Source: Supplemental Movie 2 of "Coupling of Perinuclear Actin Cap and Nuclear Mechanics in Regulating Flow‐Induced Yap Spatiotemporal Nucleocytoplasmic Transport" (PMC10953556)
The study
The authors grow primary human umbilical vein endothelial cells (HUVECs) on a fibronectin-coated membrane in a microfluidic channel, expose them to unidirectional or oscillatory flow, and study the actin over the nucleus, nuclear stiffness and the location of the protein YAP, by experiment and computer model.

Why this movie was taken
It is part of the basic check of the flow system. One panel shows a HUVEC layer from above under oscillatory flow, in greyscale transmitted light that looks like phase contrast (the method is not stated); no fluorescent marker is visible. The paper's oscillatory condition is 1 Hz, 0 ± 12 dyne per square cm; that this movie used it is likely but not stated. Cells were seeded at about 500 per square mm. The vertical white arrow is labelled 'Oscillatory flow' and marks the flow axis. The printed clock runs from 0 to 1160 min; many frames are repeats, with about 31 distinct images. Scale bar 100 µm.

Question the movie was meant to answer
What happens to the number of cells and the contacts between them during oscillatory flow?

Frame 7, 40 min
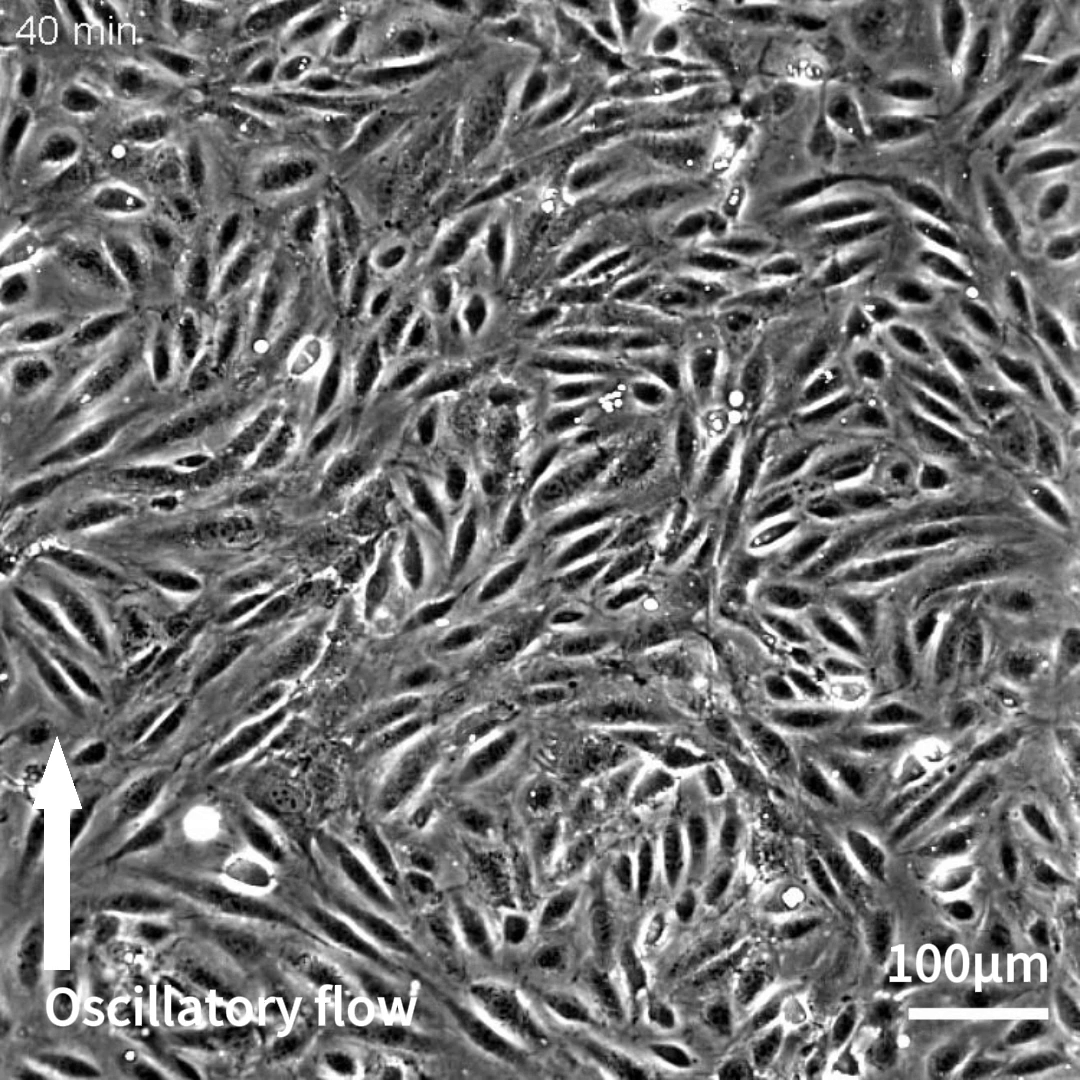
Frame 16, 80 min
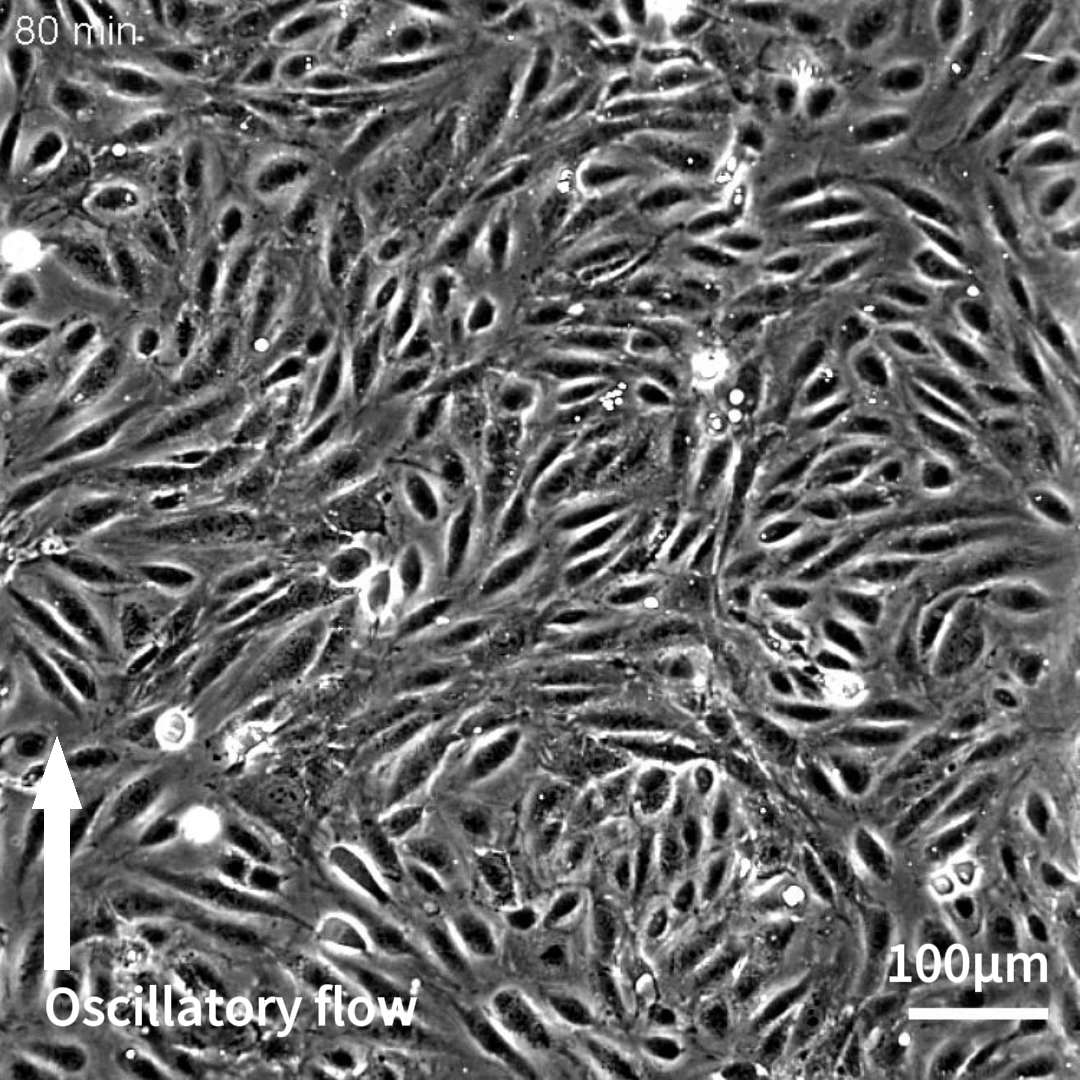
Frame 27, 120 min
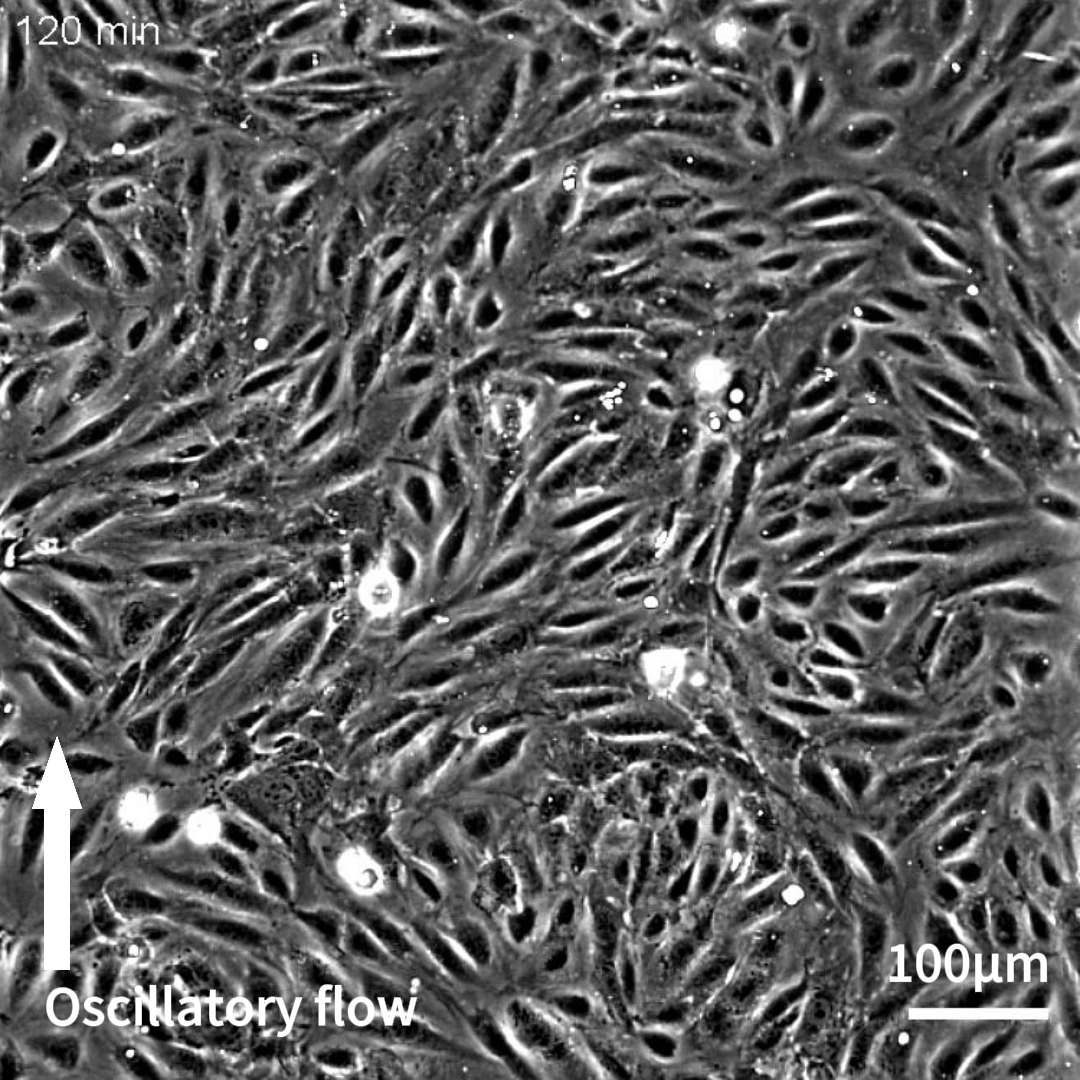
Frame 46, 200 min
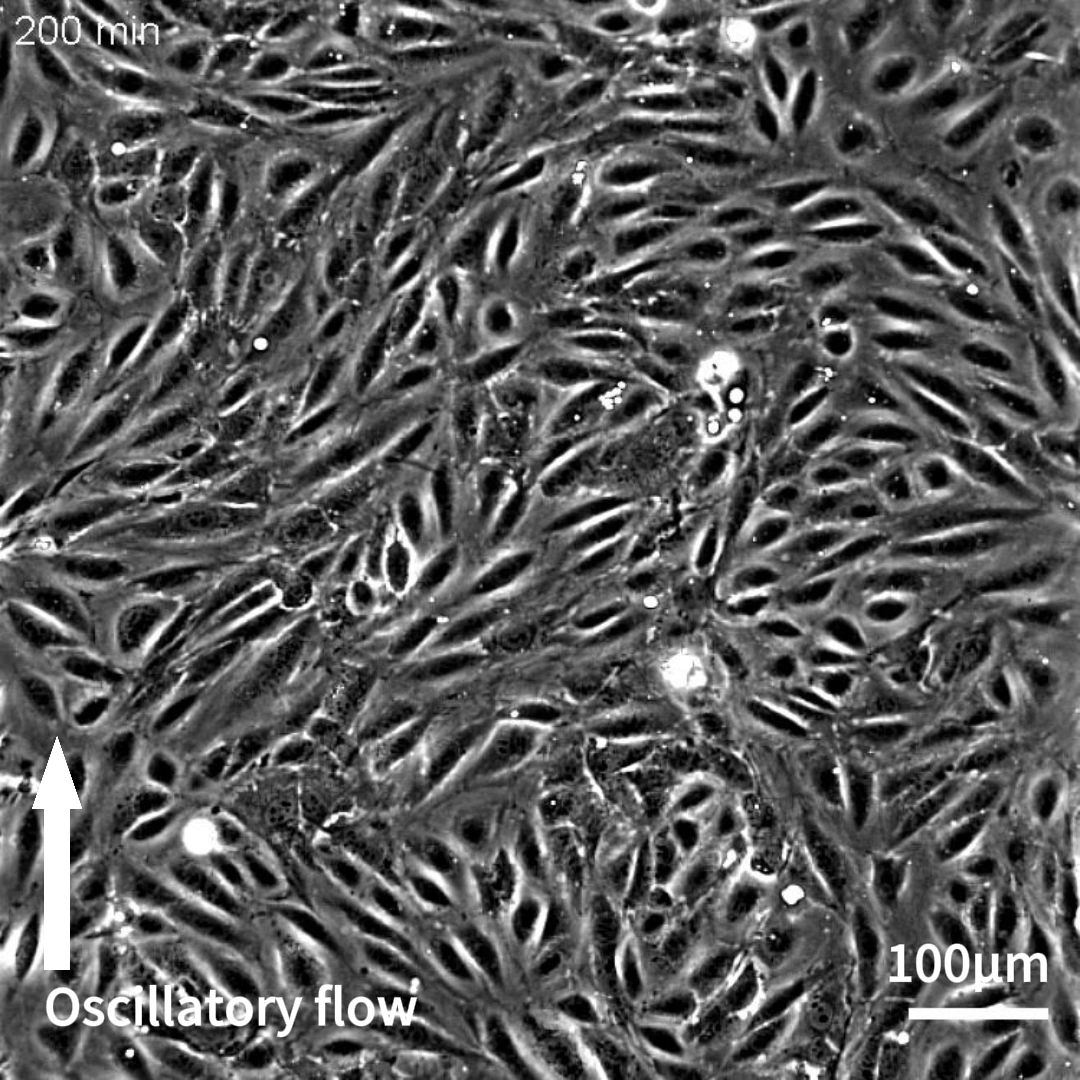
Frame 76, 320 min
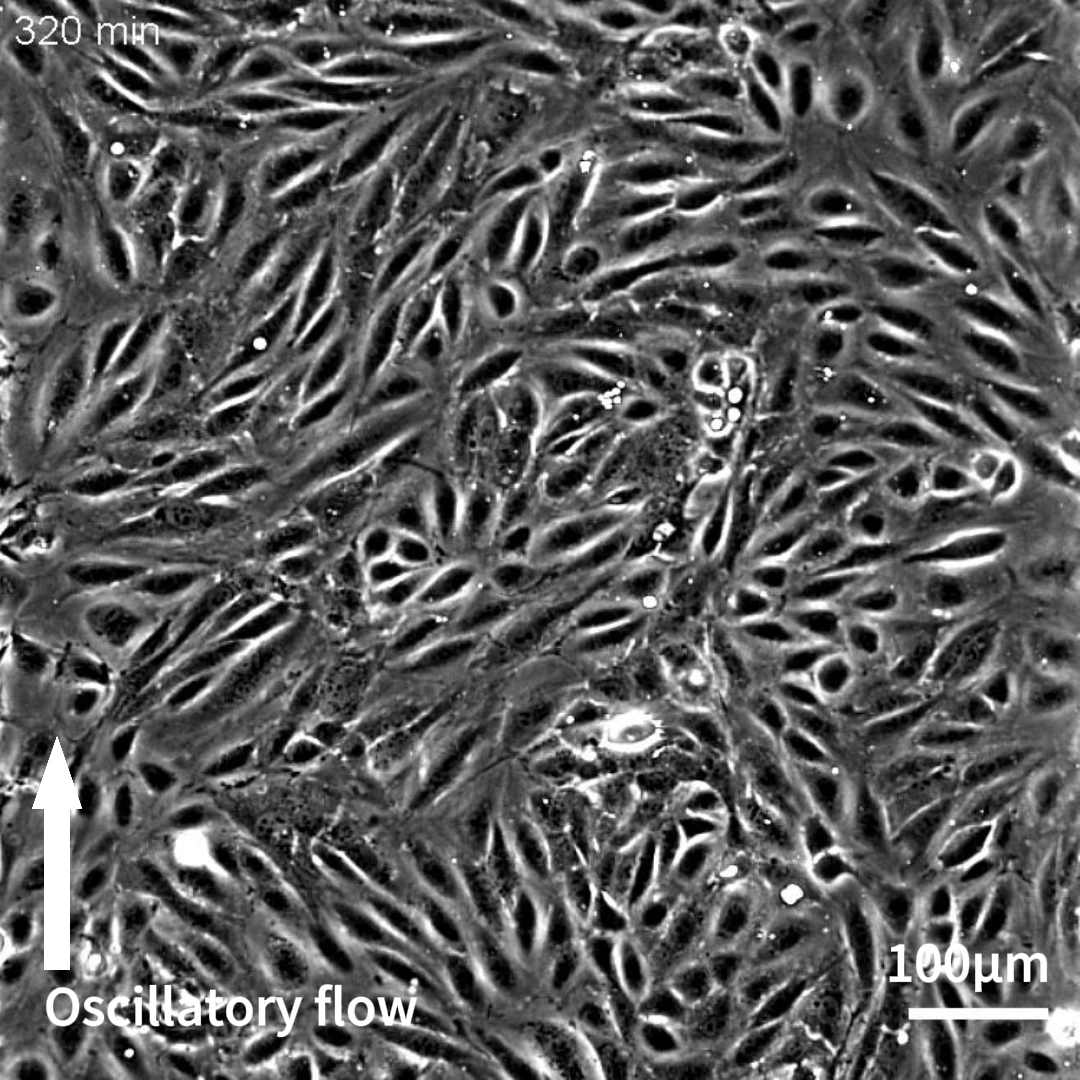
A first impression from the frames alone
Confluent HUVECs turn across the axis of reversing flow. Seen: the share of the sheet within 30° of perpendicular rises from about 39% (40 min) to 53% (1160 min), and the share within 30° of the axis falls from about 24% to 12%. Separate patches merge into a nearly perpendicular band. Known: steady one-way flow usually aligns these cells along flow, and oscillatory flow usually leaves them poorly aligned. Inference: the cells may avoid the axis of alternating shear or of a cyclic membrane strain made by pressure reversals; stretched cells on compliant supports typically turn away from the strain axis. Nematic coarsening of the initial across-flow bias is a strong rival. One field, no static control.

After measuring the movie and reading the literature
Vessel-lining cells turn across a reversing flow
In one 19-hour movie (1 of 1 under reversing flow), a sheet of human vein lining cells slowly came to lie more across the flow axis, while one sister sheet under one-way flow turned along it; with one field and no static time-lapse, whether the reversing flow is the cause is untested.

The cause of this turn cannot be settled here: there is one oscillatory field, no static time-lapse, and one available check partly opposes a pull toward perpendicular. The turn itself is real.

Endothelial cells under steady one-way flow normally lie along it; under reversing flow they are usually described as poorly aligned (established knowledge). In this sheet, thirty images at 40-min steps show the share within 30 degrees of perpendicular rising from 0.39 to 0.53 and the share near the axis falling from 0.25 to 0.12. Segmented cell bodies (288 at 40 min, 266 at the end) and five filter settings agree. The change begins only after about 400 min. Alignment across flow rose in 19 of 23 tiles, but by mean angle alone 16 of 23 came closer to perpendicular and 7 moved away. A lower patch stays along the axis and the upper left ends oblique.

Movie 1, one sheet under one-way flow, shows that the measure can find alignment: its near-axis share rises from 0.28 to 0.74. It is not a matched control, because the oscillatory sheet started more elongated and already biased across flow.

The leading explanation, at about 45%, is coarsening: neighbouring patches merged around a chance bias. Orientation stays correlated over longer distances with time, and all 4 tiles that began within 12 degrees of perpendicular moved away from it, as expected if they follow neighbours rather than the flow axis. The main rival, at about 38%, is a weak flow-linked preference. The mean moved from 29 to 14 degrees off perpendicular, and the net change points almost exactly along that axis (0.23, -0.04). Late rotation fits a pull of -5.0 degrees per 240 min, against about +16 toward the axis in Movie 1; but over the whole movie it is only -3.2, early only -0.8, with offsets as large. Membrane stretch is less likely because the chip is bonded to glass, though strain was not measured.

The paper uses the movie for density and contacts. Fig. S1e prints contact maps in which OSS-20h cells look steep and USS-20h cells flat, by eye the movies turned 90 degrees, without remark. Main Figs 2-5 and S3-S10 were not opened. The nearest opened paper has HUVEC sheets perpendicular to very high steady shear (PMC9165505); only the reversing, ordinary-magnitude flow would be new. Static and oscillatory fields matched for starting angle, in several chips, would settle it.

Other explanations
1. A weak orienting preference for perpendicular caused by reversing flow, added to coarsening (about 38%). For: direction of the net change; after 400 min a fitted restoring term of -5.0 deg per 240 min toward perpendicular, where the same fit in Movie 1 gives about +16 toward the axis. Against: whole-movie term only -3.2, early -0.8, with offset terms of similar or larger size (+3.7 and -2.6 overall; +6.0 and -3.8 early), so the fit is poor; 4 of 4 nearly perpendicular tiles left that direction; 1 field.
2. Cyclic strain of the thin PDMS membrane (about 7%). For: HUVECs align perpendicular to uniaxial strain (PMC4941569). Against: device bonded to a glass coverslip, which should limit strain if the membrane is backed by glass (inference); strain is not measurable at 40-min sampling.
3. Channel wall, secondary flow or mislabelled axis (about 9%). For: the drawn channel bends; a pale strip of unknown nature appears at the right edge late. Against: Fig. S1e and the movies keep the same relative orientation of both conditions, by eye. The axis itself could not be confirmed from the pixels.
4. Imaging artefact (<1%): two methods and several scales agree, and Movie 1 gives the opposite sign.

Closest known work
Nearest: PMC9165505 (opened passages): HUVEC monolayers align along flow at 1.4 Pa and perpendicular at 8 Pa steady flow. Same: collective perpendicular HUVEC sheet. Differs: one-way flow, far above the likely 1.2 Pa peak here. 
PMC7005002 (opened passages): lymphatic endothelial cells perpendicular at peak shear in spatial gradients; steady flow.
PMC4941569 (opened passages): HUVECs perpendicular to uniaxial cyclic strain, along flow when both act; no alignment in static control.
PMC12518141 (opened passages): endothelial layers order by defect annihilation and coarsening under shear, along flow; supports the best explanation's mechanism.
Eight searches of open titles and abstracts returned no paper reporting perpendicular turning under zero-mean oscillatory shear; body text was not searched. Left as new, if real: the same perpendicular tendency under reversing flow of ordinary magnitude.

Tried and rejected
Frame repeats or splices as cause (regular 40-min steps). Filter-scale dependence (none). Halo or texture effects (cell bodies agree). One patch driving the average (19 of 23 tiles raise cos2theta, 16 of 23 by angle). The template drift test failed and is not relied on. Attempt to confirm the flow axis from streaks or a channel wall: not decisive. A clean pull toward perpendicular: weakened by the 4 of 4 near-perpendicular tiles that moved away.

